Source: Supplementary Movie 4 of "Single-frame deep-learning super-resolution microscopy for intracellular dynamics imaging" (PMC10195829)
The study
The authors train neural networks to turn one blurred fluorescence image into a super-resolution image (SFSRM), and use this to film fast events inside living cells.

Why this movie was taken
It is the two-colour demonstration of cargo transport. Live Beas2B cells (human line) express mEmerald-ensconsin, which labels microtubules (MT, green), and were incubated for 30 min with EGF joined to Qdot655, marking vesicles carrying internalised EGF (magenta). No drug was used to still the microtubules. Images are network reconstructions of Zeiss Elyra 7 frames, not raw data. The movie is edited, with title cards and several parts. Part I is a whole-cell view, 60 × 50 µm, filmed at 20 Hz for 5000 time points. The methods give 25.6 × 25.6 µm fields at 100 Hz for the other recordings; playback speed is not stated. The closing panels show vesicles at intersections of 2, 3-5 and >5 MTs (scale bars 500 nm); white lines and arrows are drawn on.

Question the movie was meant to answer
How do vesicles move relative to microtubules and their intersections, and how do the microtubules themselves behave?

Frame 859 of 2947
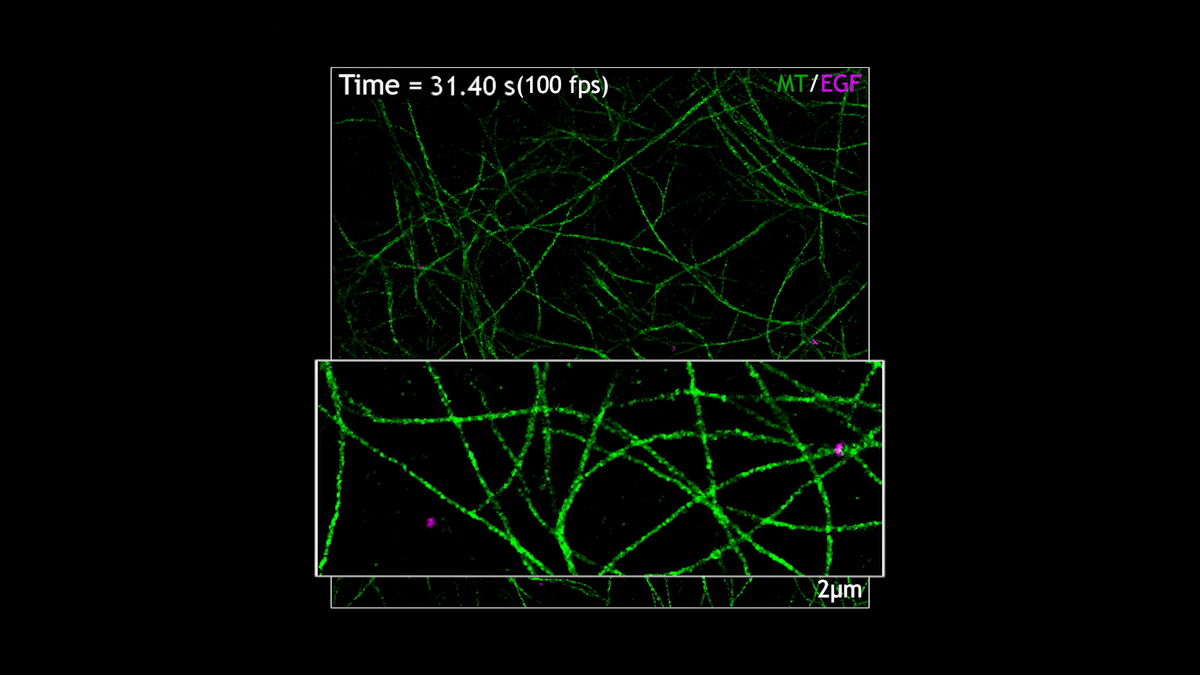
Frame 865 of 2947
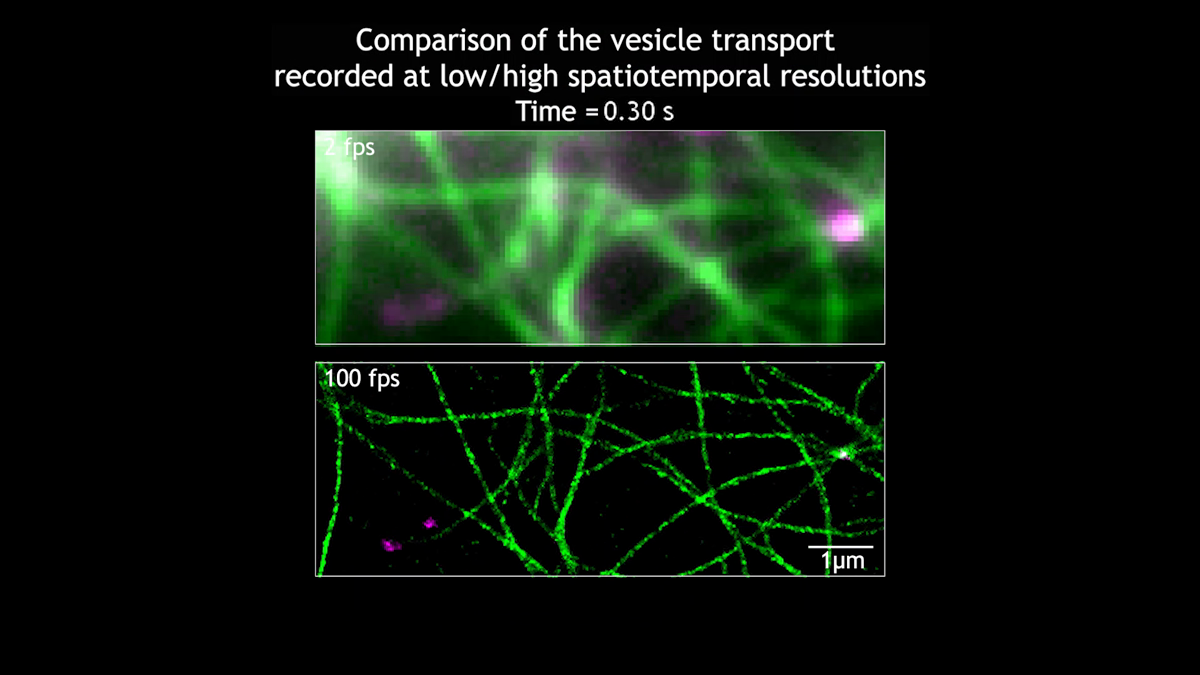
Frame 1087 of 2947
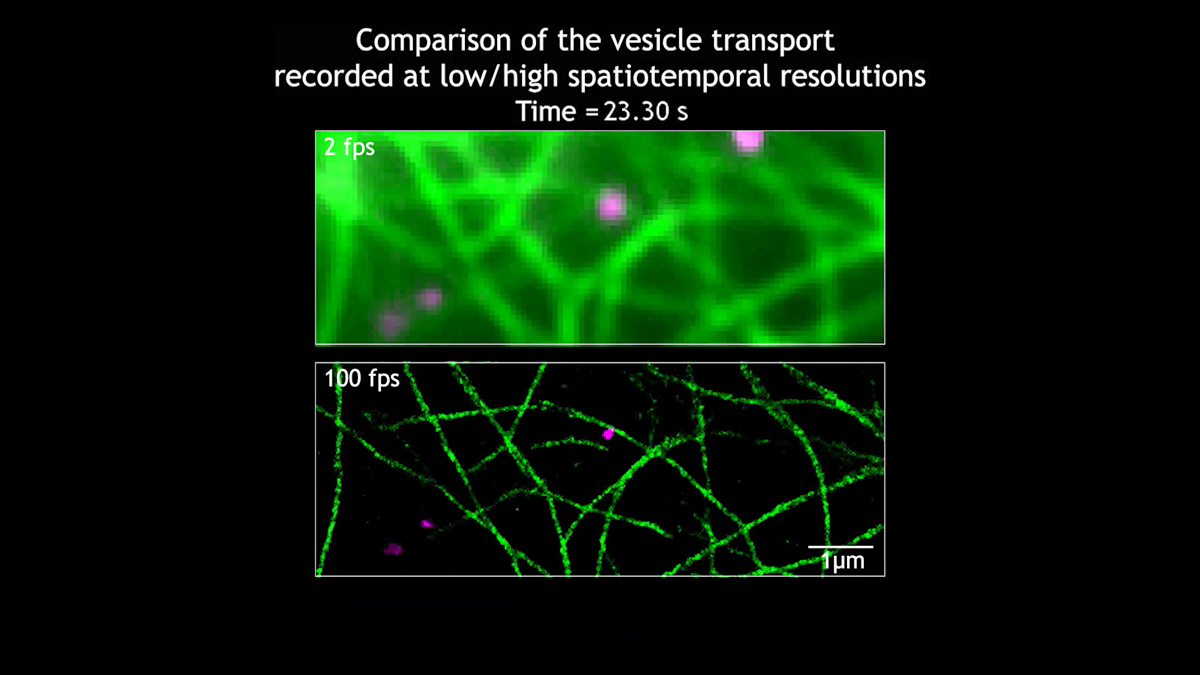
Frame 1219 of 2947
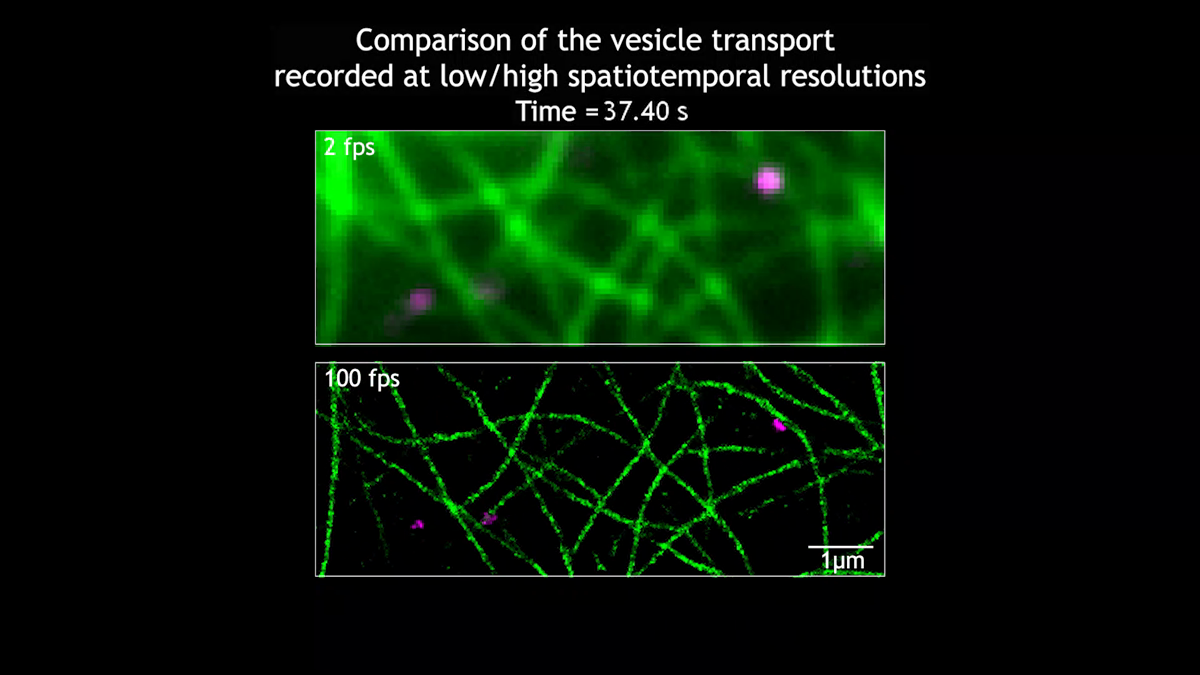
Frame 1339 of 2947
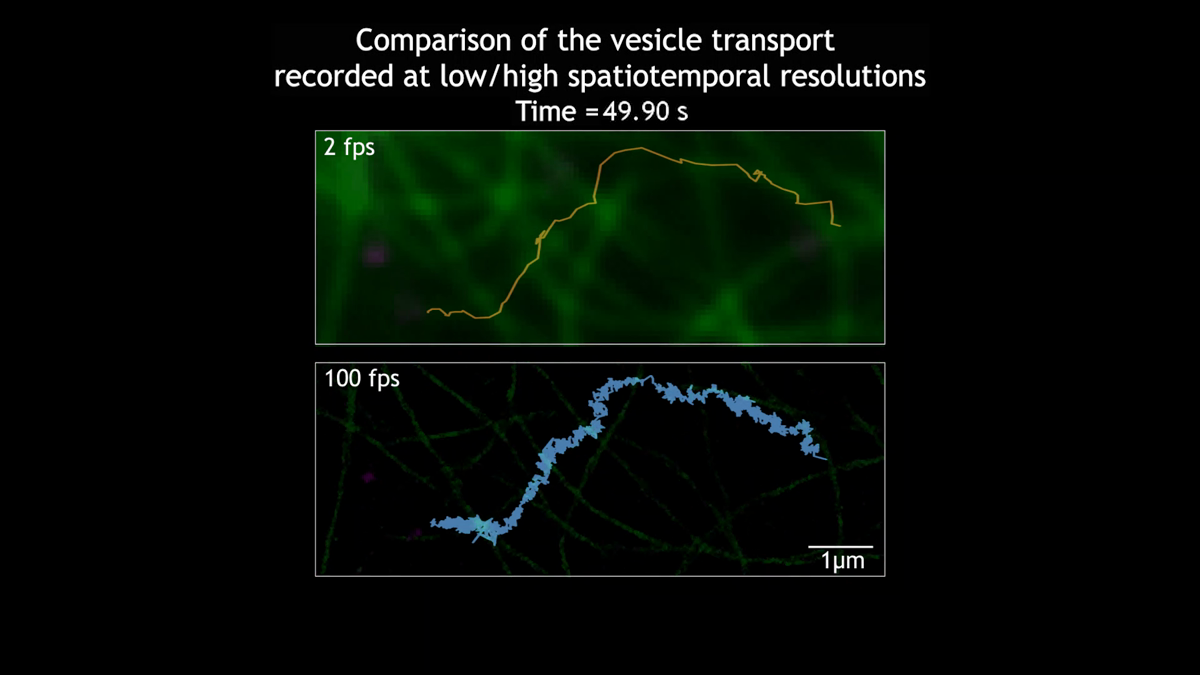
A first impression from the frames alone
A long EGF cargo run ends at a held vesicle, and one of them then leaves. The bright cargo travels about 8 µm in just over 40 s and runs together with a spot in the gap at 43.6 s. That gap site had stayed within about 0.1 µm for some 40 s. By 49.9 s a spot lies about 1 µm away. The run may have ended at an endosome contact or sorting site, where contact released or exchanged cargo. It could also be a chance meeting. Delivery to a held partner is a different idea from random pausing at crossings, and the background does not mention it.

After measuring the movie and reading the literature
Moving EGF vesicle meets parked one, then separates
In one filmed event, an EGF-carrying vesicle travels about 7 µm, waits near a microtubule crossing, overlaps a parked vesicle for about 3 seconds, and then one vesicle moves 1 µm away; which one left, and whether anything was exchanged, cannot be told.

Three tests the delivery idea needs could not be run: whether membranes touched, whether cargo was exchanged, and whether runs end at parked vesicles more often than chance. There is one event, no endosome marker, and no comparable recording in the two other movies opened. A fourth test, whether the departing vesicle followed a microtubule, mostly came out negative.

The basic sequence is real. An EGF-loaded vesicle crosses the comparison panel, 6.0 µm net and about 7.4 µm along a smoothed path, to a site where another vesicle has sat with a standard deviation of about 0.05 µm for some 40 s. The two are separate at 43.1 s, a single spot in 6 of 6 kept frames from 43.6 to 46.2 s, and parting by 46.8 s. By 49.9 s one spot is about 1.1 µm away and the other remains. Both the blurred and the reconstructed panels show it.

Three details weaken the idea of delivery to a special partner. First, the traveller had slowed before contact, lingering 0.5-0.9 µm short of the parked vesicle near a microtubule crossing; the paper describes such pauses. Second, the gap is not always microtubule-free: a faint filament lies beneath the parked spot in 20 of 95 frames, against none of 95 at two empty control sites. In the other 75 frames none was detected, so its attachment is inferred. Third, a rough density estimate gives 0.2-0.5 chance meetings along such a path (inference), so one is unremarkable. Against my reading, the exit path carries a detectable filament in only 1 of 6 frames after parting begins, and the departure followed 40 s of stillness by only about 3 s.

A third, intermittent spot sits beside the parked one, so the leaver could be any of three. Intensities fluctuate independently, the display clips, and the panel fades under a drawn trace as the spots part.

The source paper plots this run in Fig. 5c,d, and the drawn trace stops at the meeting site, but the text uses it only to compare sampling rates. Supplementary Figs 25-27 show no such meeting. The nearest known work films EGF vesicles contacting and uniting with EEA1 vesicles and later moving away (PMC7194439); seconds-long kiss-and-run docking is also established (PMC9359993).

My judgement: an ordinary encounter, about 65%; exchange or triggered release, about 15%. It is one unlabelled example of a known kind. Deciding would need two Qdot colours, endosome markers and position-randomised controls.

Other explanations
1) Contact with cargo exchange, or contact releasing a held vesicle (about 15%). For: A barely moved for 40 s before the meeting. Against: nothing specific; untestable here. Brightness fluctuates independently (A-B r=0.09, A-cargo r=-0.14, A CV 0.51), the display clips (cargo near 250), and the panel fades under a drawn trace from about 47 s. Sums before (A 619-1134 at 34-37 s) and merged (907-1559 at 44-46 s) do not separate addition from exchange.
2) Fusion then fission (about 8%). For: one compact blob for about 2.6 s. Against: slightly wider than A alone; two sources below the blur limit would look alike.
3) Passing in projection at different heights (about 10%). For: widefield data cannot exclude it; the filament flickers as if out of plane or poorly reconstructed.
4) Splice or reconstruction artefact (about 2%): the sequence appears in both the blurred and network panels and the clock advances steadily.
Under any of these the leaver may be the cargo, A or B.

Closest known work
Nearest: PMC7194439 (opened, passages). Live cells; most EEA1 vesicles oscillate in a limited area in unstimulated HeLa cells, EGF vesicles contact and unite with nearby EEA1 vesicles, and EGF vesicles later move rapidly away, suggested to be along microtubules; in PAE cells pairs meet, part and return in 'a kind of dance'. Same kind of sequence, with markers; differs in lacking the 100 Hz rate and resolved microtubules.
PMC10195829 (source, opened): collisions, crossing pauses and hand-over by fluctuating microtubules in the same system; the parked partner and 3 s overlap are not described.
PMC9359993 (opened, passages): Rab5 and Rab11 vesicles dock on SNX1 endosomes in kiss-and-run with 4 s periodic residence in HeLa. Our single ~3 s overlap does not test that.
PMC3447934, PMC3167862: abstracts in search only.
What is left as new: only that the paper's plotted run stops at an unmentioned parked spot, n=1.

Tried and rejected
Exit along a microtubule: withdrawn as a claim; a filament is on the path in 1 of 6 frames at 47.3-49.9 s and also once at 26.9 s when nothing left. 'Filament through much of the movie' narrowed to 20 of 95 frames. Brightness bookkeeping: defeated by clipping, blinking and the fade. Assigning the leaver by brightness: stayer and leaver reverse in rank between 47.8 and 49.4 s. Average green by time: intermittent, no clear onset at separation (exit maximum 0.55 at 24-28 s, 0.48 at 44-48 s). Full-field spot density: 78-118 detections, noise-dominated, and panel bounds failed; not used. The full-field part stops at 31.4 s, before the meeting. Only every fifth frame was decoded, about 0.5 s apart.

